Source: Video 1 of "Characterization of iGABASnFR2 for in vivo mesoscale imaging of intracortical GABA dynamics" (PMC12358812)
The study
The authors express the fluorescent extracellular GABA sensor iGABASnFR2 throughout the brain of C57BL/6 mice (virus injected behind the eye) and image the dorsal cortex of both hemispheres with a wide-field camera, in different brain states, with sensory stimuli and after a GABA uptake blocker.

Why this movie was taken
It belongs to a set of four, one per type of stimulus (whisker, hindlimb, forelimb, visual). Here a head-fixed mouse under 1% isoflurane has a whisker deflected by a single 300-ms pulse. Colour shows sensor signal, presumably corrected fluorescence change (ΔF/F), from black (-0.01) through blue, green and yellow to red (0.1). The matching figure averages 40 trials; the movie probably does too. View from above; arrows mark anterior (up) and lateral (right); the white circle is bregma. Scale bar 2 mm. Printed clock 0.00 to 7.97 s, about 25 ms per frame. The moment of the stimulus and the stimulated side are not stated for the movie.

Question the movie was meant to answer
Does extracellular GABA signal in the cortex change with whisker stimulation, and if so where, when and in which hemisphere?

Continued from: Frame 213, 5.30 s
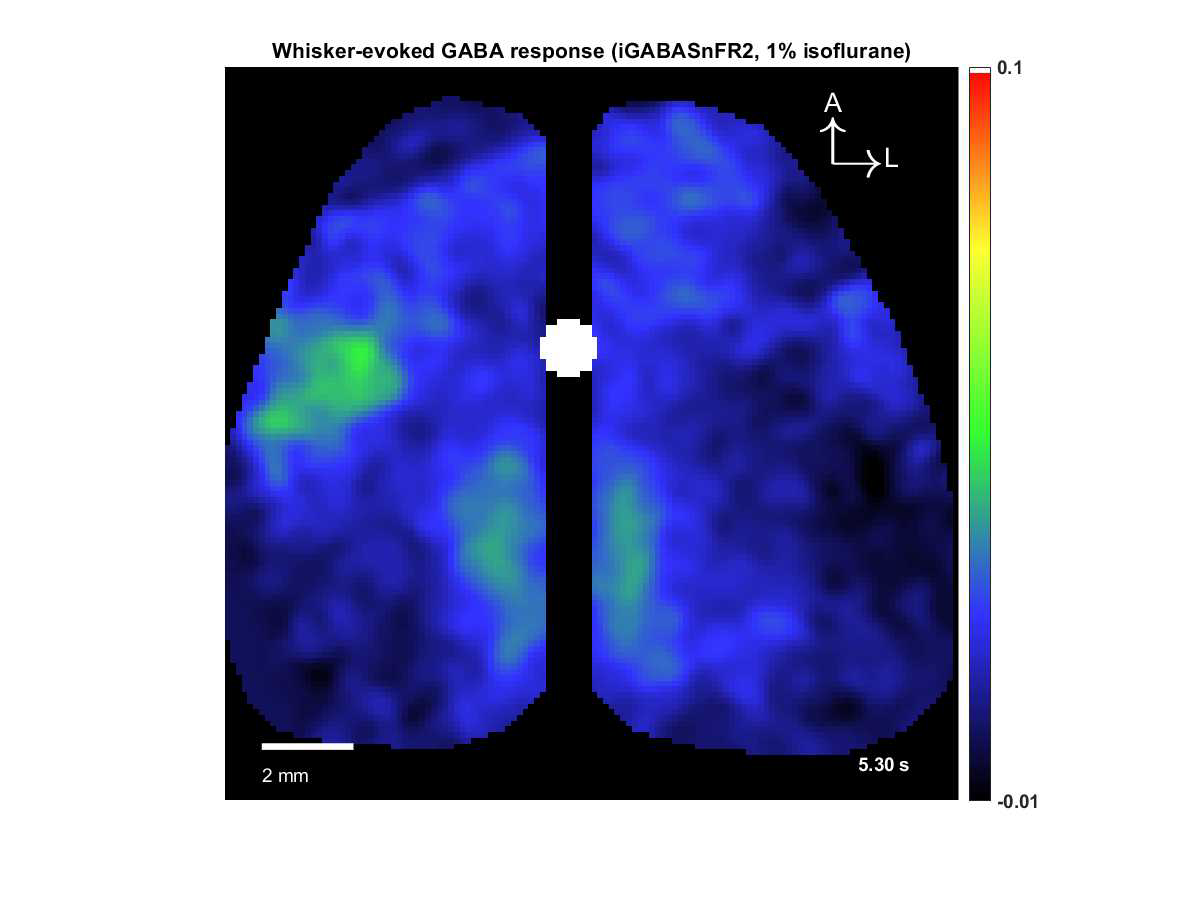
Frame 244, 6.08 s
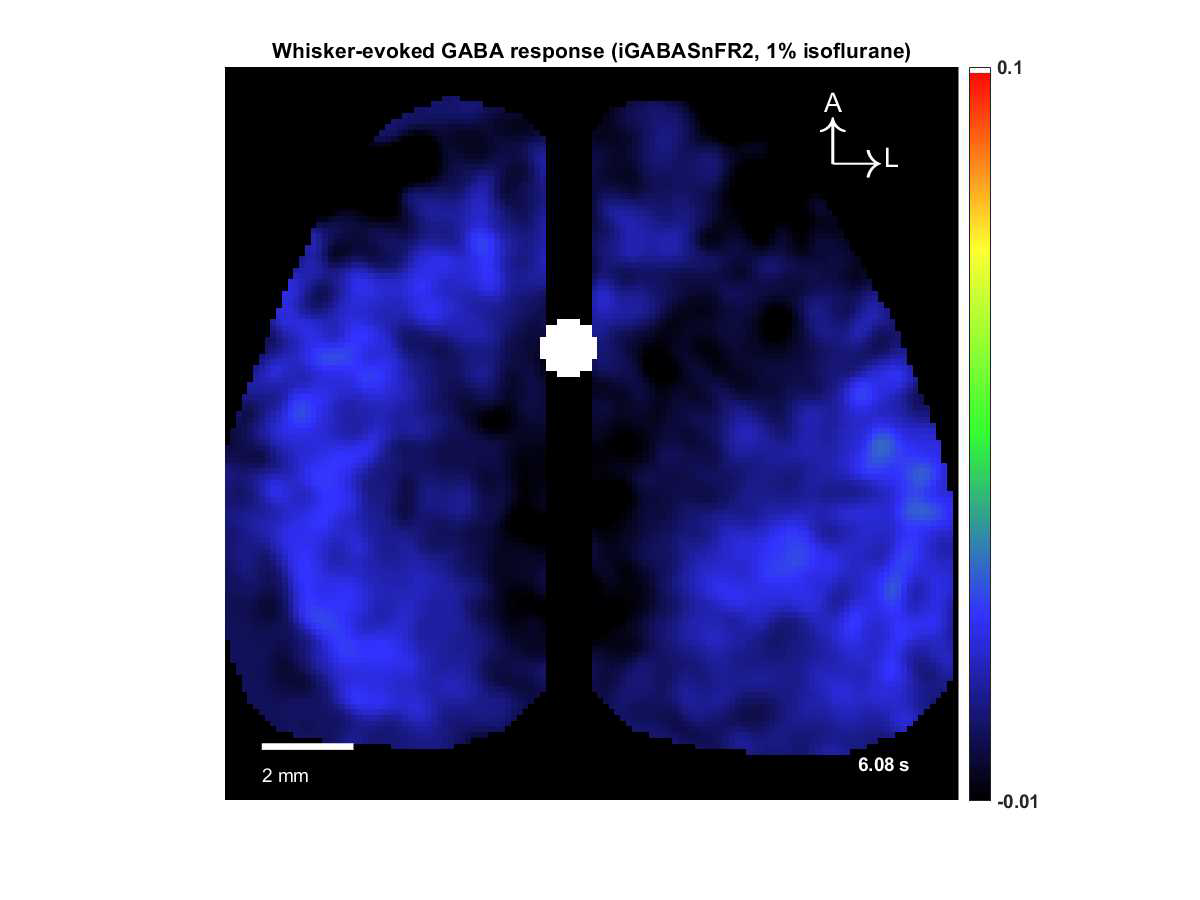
The cortex runs through a large bilateral GABA bout and then lets it lapse, midline first. By 5.42 s signal reaches about 4-5% in retrosplenial cortex and 3-4% in medial frontal cortex on both sides, with the left lateral focus still active. The frontal part drops to about 2% by 5.50 s, and by 5.70 s the rise fills posterior parietal and visual cortex, about 5% on the left and 3% on the right, while retrosplenial signal persists. The bout's cortex-wide average, about 2.5% near 5.65 s, equals that of the whisker response and is twice any pre-stimulus bout, although its local peak is only half as high. GABA cannot diffuse millimetres so quickly, so activity probably passed along corticocortical axons, recruiting local interneurons in turn, as in slow waves under anaesthesia.

Right lateral cortex rises to about 1-3% during the bout, so its long deficit was not a lasting loss of responsiveness. Its smaller rise could still reflect residual absorption.

Patches shrink in place by 5.83 s, suggesting falling release with continued GAT uptake. By 6.08 s parts of midline and right sensorimotor cortex reach the floor, while lateral areas keep about 1-2%. A shared interneuron pause or midline blood-volume signal could explain this.

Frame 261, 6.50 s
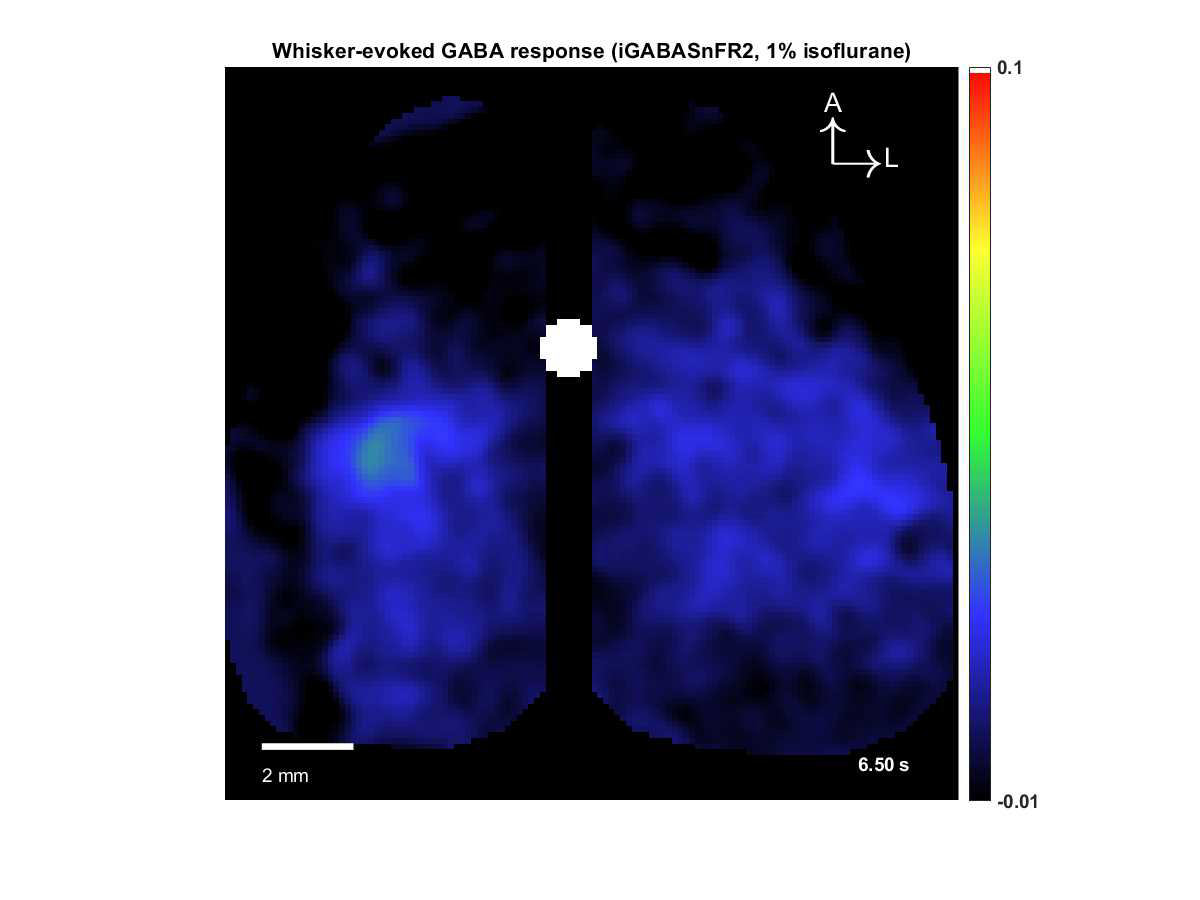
The cortex sinks briefly, recovers GABA signal from behind, and then concentrates it in one left focus behind bregma. At 6.15 s retrosplenial and right frontal cortex lie at the scale floor. Both hemispheres then refill, and posterior cortex, probably visual and association areas, reaches about 2-3% on both sides by 6.30-6.35 s. These patches fade as the left focus emerges by 6.42 s and strengthens in place to about 3% at 6.50 s. It lies beside the left hindlimb focus of the companion recording, so hindlimb or trunk somatosensory cortex is likelier than barrel cortex.

Frontal cortex on both sides and the left lateral margin meanwhile fall to the floor, so one uniform optical artefact cannot explain the pattern. Local interneurons are probably releasing GABA in a spontaneous bout under isoflurane. At 3.5 s after the deflection, and no larger than pre-stimulus events, it is unlikely to be a whisker response.

Right lateral cortex now holds about 1-2%, like its surroundings, so the deficit over the barrel territory has largely resolved, as expected if blood-volume absorption or depressed release had faded.

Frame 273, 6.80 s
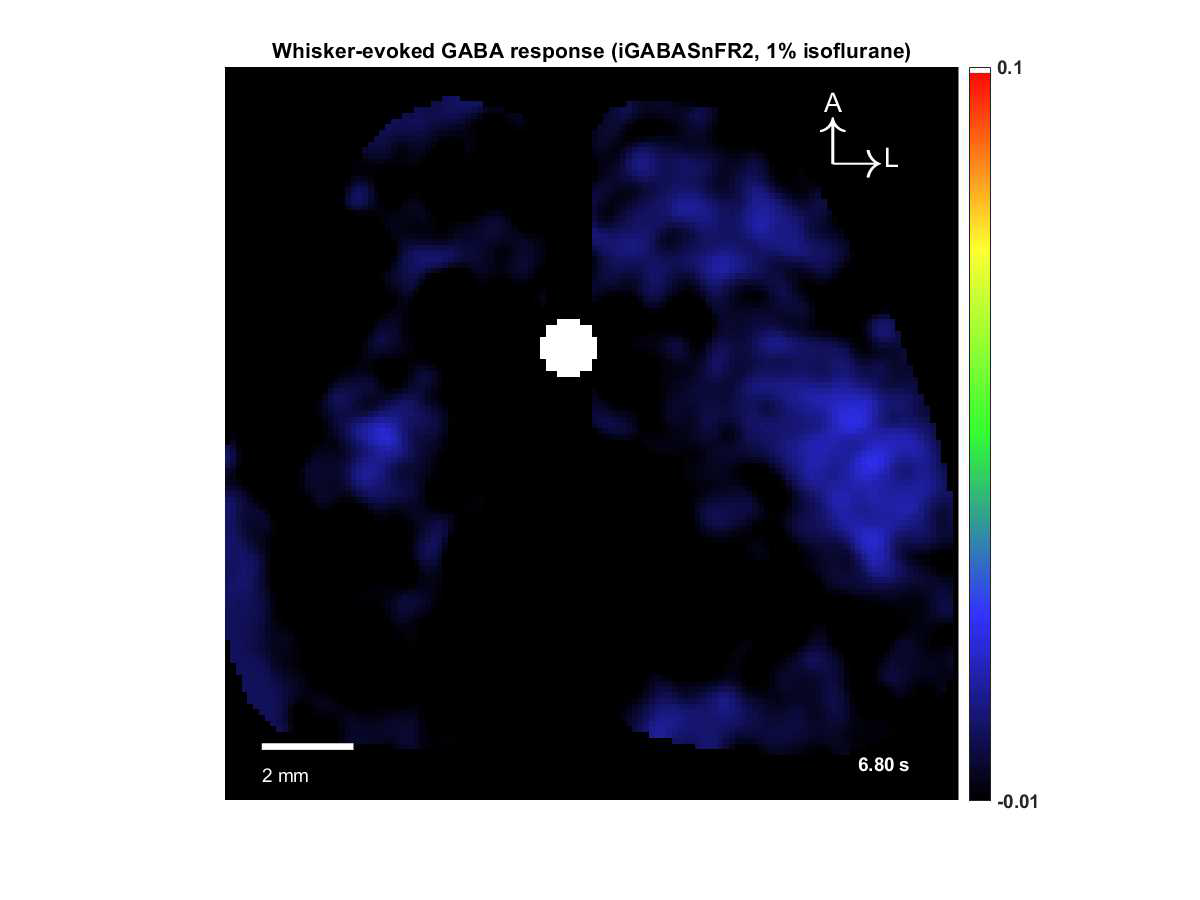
The cortex lets its left limb-area GABA burst lapse, holds a weak bilateral signal, then loses it from the midline outward. The left focus fades in place from about 3% to near 1% by 6.60 s, as expected when release drops and GAT uptake and diffusion continue. Most cortex behind bregma stays near 0.5-1.5% until 6.70 s, while signal returns in left lateral cortex.

Retrosplenial cortex dims first, from about 6.65 s, and by 6.80 s the floor-level zone covers most medial, parietal and visual cortex on both sides. This repeats the midline-first losses near 2.63 and 6.08 s. Retrosplenial interneurons may pause first in a shared down state, but a recurring blood-volume signal around midline veins fits equally well. Right frontal cortex meanwhile rises off the floor to about 1%, so a uniform artefact is insufficient.

Right lateral cortex, including probable barrel territory, keeps about 1-1.5% and is now among the strongest areas, supporting recovery from its post-stimulus deficit. Nothing suggests a new whisker response.

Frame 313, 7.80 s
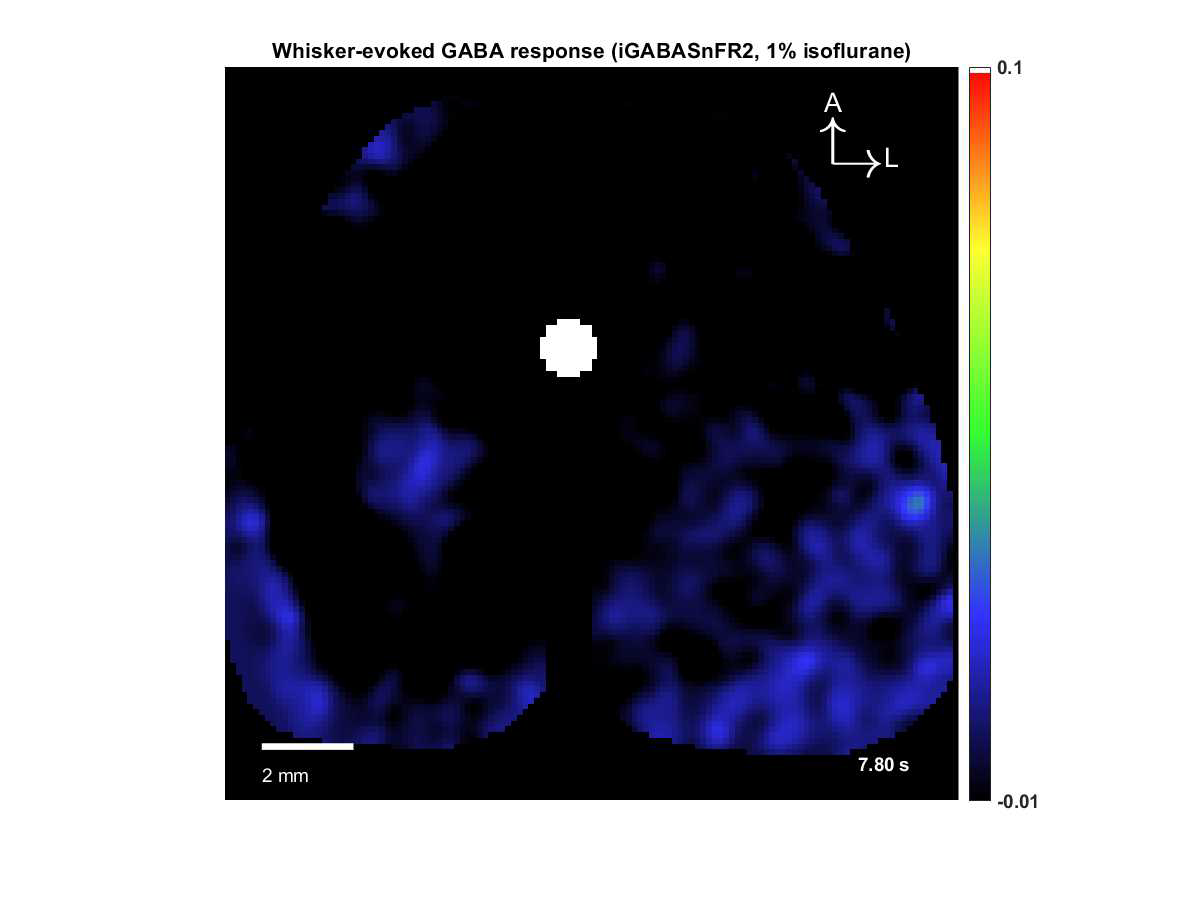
The cortex falls into a near-global GABA-signal trough, then recovers weakly, mainly from behind. Right lateral cortex, including probable barrel territory, holds about 1.5-2% longest, shrinking to a lateral focus by 7.13 s; by 7.30 s nearly all of both hemispheres, about 96%, is at the scale floor. This is as widespread as the 4.28-4.63 s deficit, though the floor hides which is deeper. It has no cortex-wide counterpart in the companion recordings, so it is probably not driven by the stimulus.

Interneurons across the cortex may have paused in a down state while GATs kept clearing GABA, but blood-volume change or slow baseline drift could also lower the signal.

Sensorimotor cortex beside bregma rises briefly on both sides at 7.63 s, then falls as right posterior cortex and a left parietal patch reach about 1-2%. This front-to-back exchange suits spontaneous activity spreading along corticocortical axons. The right posterior signal is patchy, and its small lateral spot, about 2-3%, could be noise or a vessel. Over 4 s after deflection, nothing resembles a whisker response.

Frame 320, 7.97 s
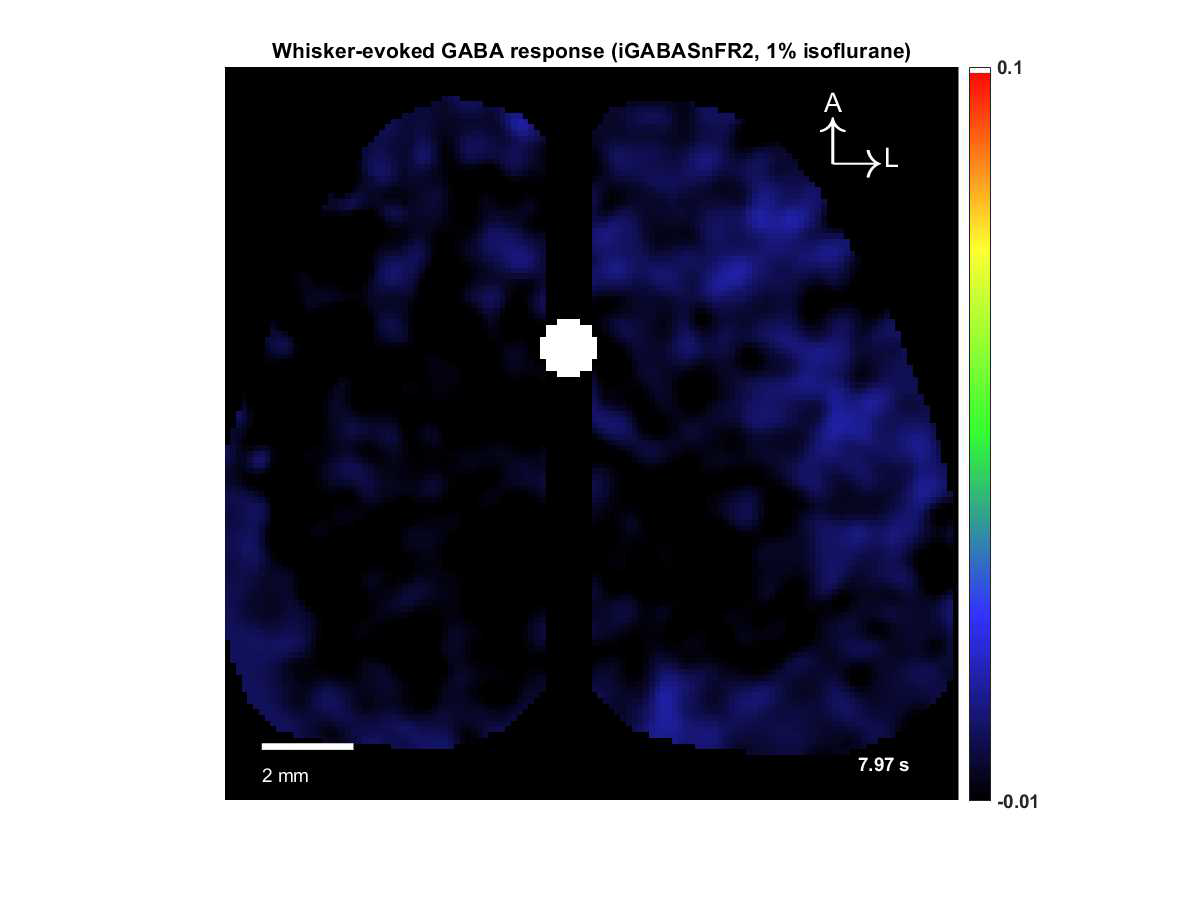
The cortex loses its weak posterior GABA signal, then lifts back toward baseline as the recording ends. Right posterior cortex and the left parietal patch fade in place by 7.90 s, leaving mainly the margins above the floor. The small right lateral spot fades with them, so it was not a fixed bright structure. Recovery begins in right lateral and frontal cortex by 7.95 s, and by 7.97 s reaches about 0-1% over much of the right hemisphere and left frontal cortex, while medial posterior cortex stays low. Interneurons may be resuming release, but most of the rise falls in the final frame and the series appears smoothed in time, so a filter's edge effect is likely.

Right lateral cortex is again above the floor, as it was from about 5.3 s, so its post-stimulus deficit was temporary. Only the 3.02-3.40 s event, above 10% in the probable right barrel field with a smaller left focus, clearly exceeds the roughly 5% local peaks before and after. The bout near 5.65 s matched it in cortex-wide average, so focal size and timing after the mark, rather than total signal, make the earlier event the convincing whisker-evoked GABA response.

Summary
Inhibitory interneurons release GABA, GAT transporters and diffusion remove it, and iGABASnFR2 reports the balance outside cells, here relative to baseline. Until the stimulus mark at 2.98 s, both hemispheres show brief fluctuations up to about 5%, often centred on limb areas, perhaps ongoing interneuron activity under isoflurane or residual vascular signal. After the mark, right lateral cortex rises from 3.02 s and passes 10% at 3.15 s; a left parietal focus reaches about 7%. Both are falling by 3.23 s; the left is about 2.5% at 3.30 s and at baseline near 3.35 s.

Cortex beside and behind bregma, mainly limb areas, drops to the scale floor on both sides by 3.40 s, while right anterolateral signal persists or returns until about 3.95 s. By 3.85 s the low zone covers most of the right whisker-responding cortex. A wide deficit peaks around 4.28-4.63 s, lingering over right lateral cortex until about 5.3 s. A bilateral bout at 5.30-5.70 s equals the evoked response in cortex-wide average, about 2.5%, followed by weaker rises and a near-global trough at 7.30 s. Signal is recovering toward baseline at 7.97 s.

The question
The movie answers partly: extracellular GABA signal clearly rises after whisker deflection, in both hemispheres but mainly the right. Frames at 3.02-3.23 s show it starting and peaking in the probable right barrel field and a strip toward secondary somatosensory cortex, within about 0.2 s of the mark, with a smaller, shorter left parietal focus, medial to the mirror of the barrel site, and a weak medial, probably motor, response. By 3.40 s most has cleared. Only this event clearly exceeds the background in local size. Limb stimuli in companion recordings peak elsewhere, beside and behind bregma, which supports a whisker-related site; the visual response is centred farther back but spreads over it.

Right dominance suggests left-whisker input through the crossed pathway, but the side is not stated, and areas rise too nearly together for the frame interval and sensor to show relay order. Area names are estimates, and the hemispheres span about 16 mm by the scale bar, too wide for mouse cortex. Later changes cannot be securely assigned to the whisker.

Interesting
First, limb areas on both sides fall to the floor from about 3.30 s, away from the strongest response. Interneurons there probably pause, lowering standing GABA: in the companion forelimb recording a similar dip recovers over 3% within about 0.13 s, too fast for blood volume. Confidence is moderate. A GABA-insensitive sensor or haemoglobin imaging, with interneuron recordings, would test this.

Second, right lateral cortex stays low until about 5.3 s, largely matching the evoked territory. Blood-volume absorption about 2 s after stimulation is plausible, as seen with uncorrected green fluorescence elsewhere (PMC5759369), but the zone's abrupt end as the new bout arrives shows that neural release can override it. Confidence is low to moderate. Haemodynamic correction should abolish a vascular deficit; paired deflections would test whether release is depressed.

Third, left forelimb or face cortex and retrosplenial cortex rise together at 5.30 s, then posterior cortex by 5.70 s. Corticocortical axons may recruit local interneurons in sequence. Hindlimb and visual recordings share the trough before it, and the hindlimb recording also shows the later rise, so a stimulus-linked rebound is somewhat likelier than a chance bout. Confidence is low to moderate. Single trials, no-stimulus controls and simultaneous voltage or calcium imaging would show whether this sequence recurs and whether excitation precedes GABA.

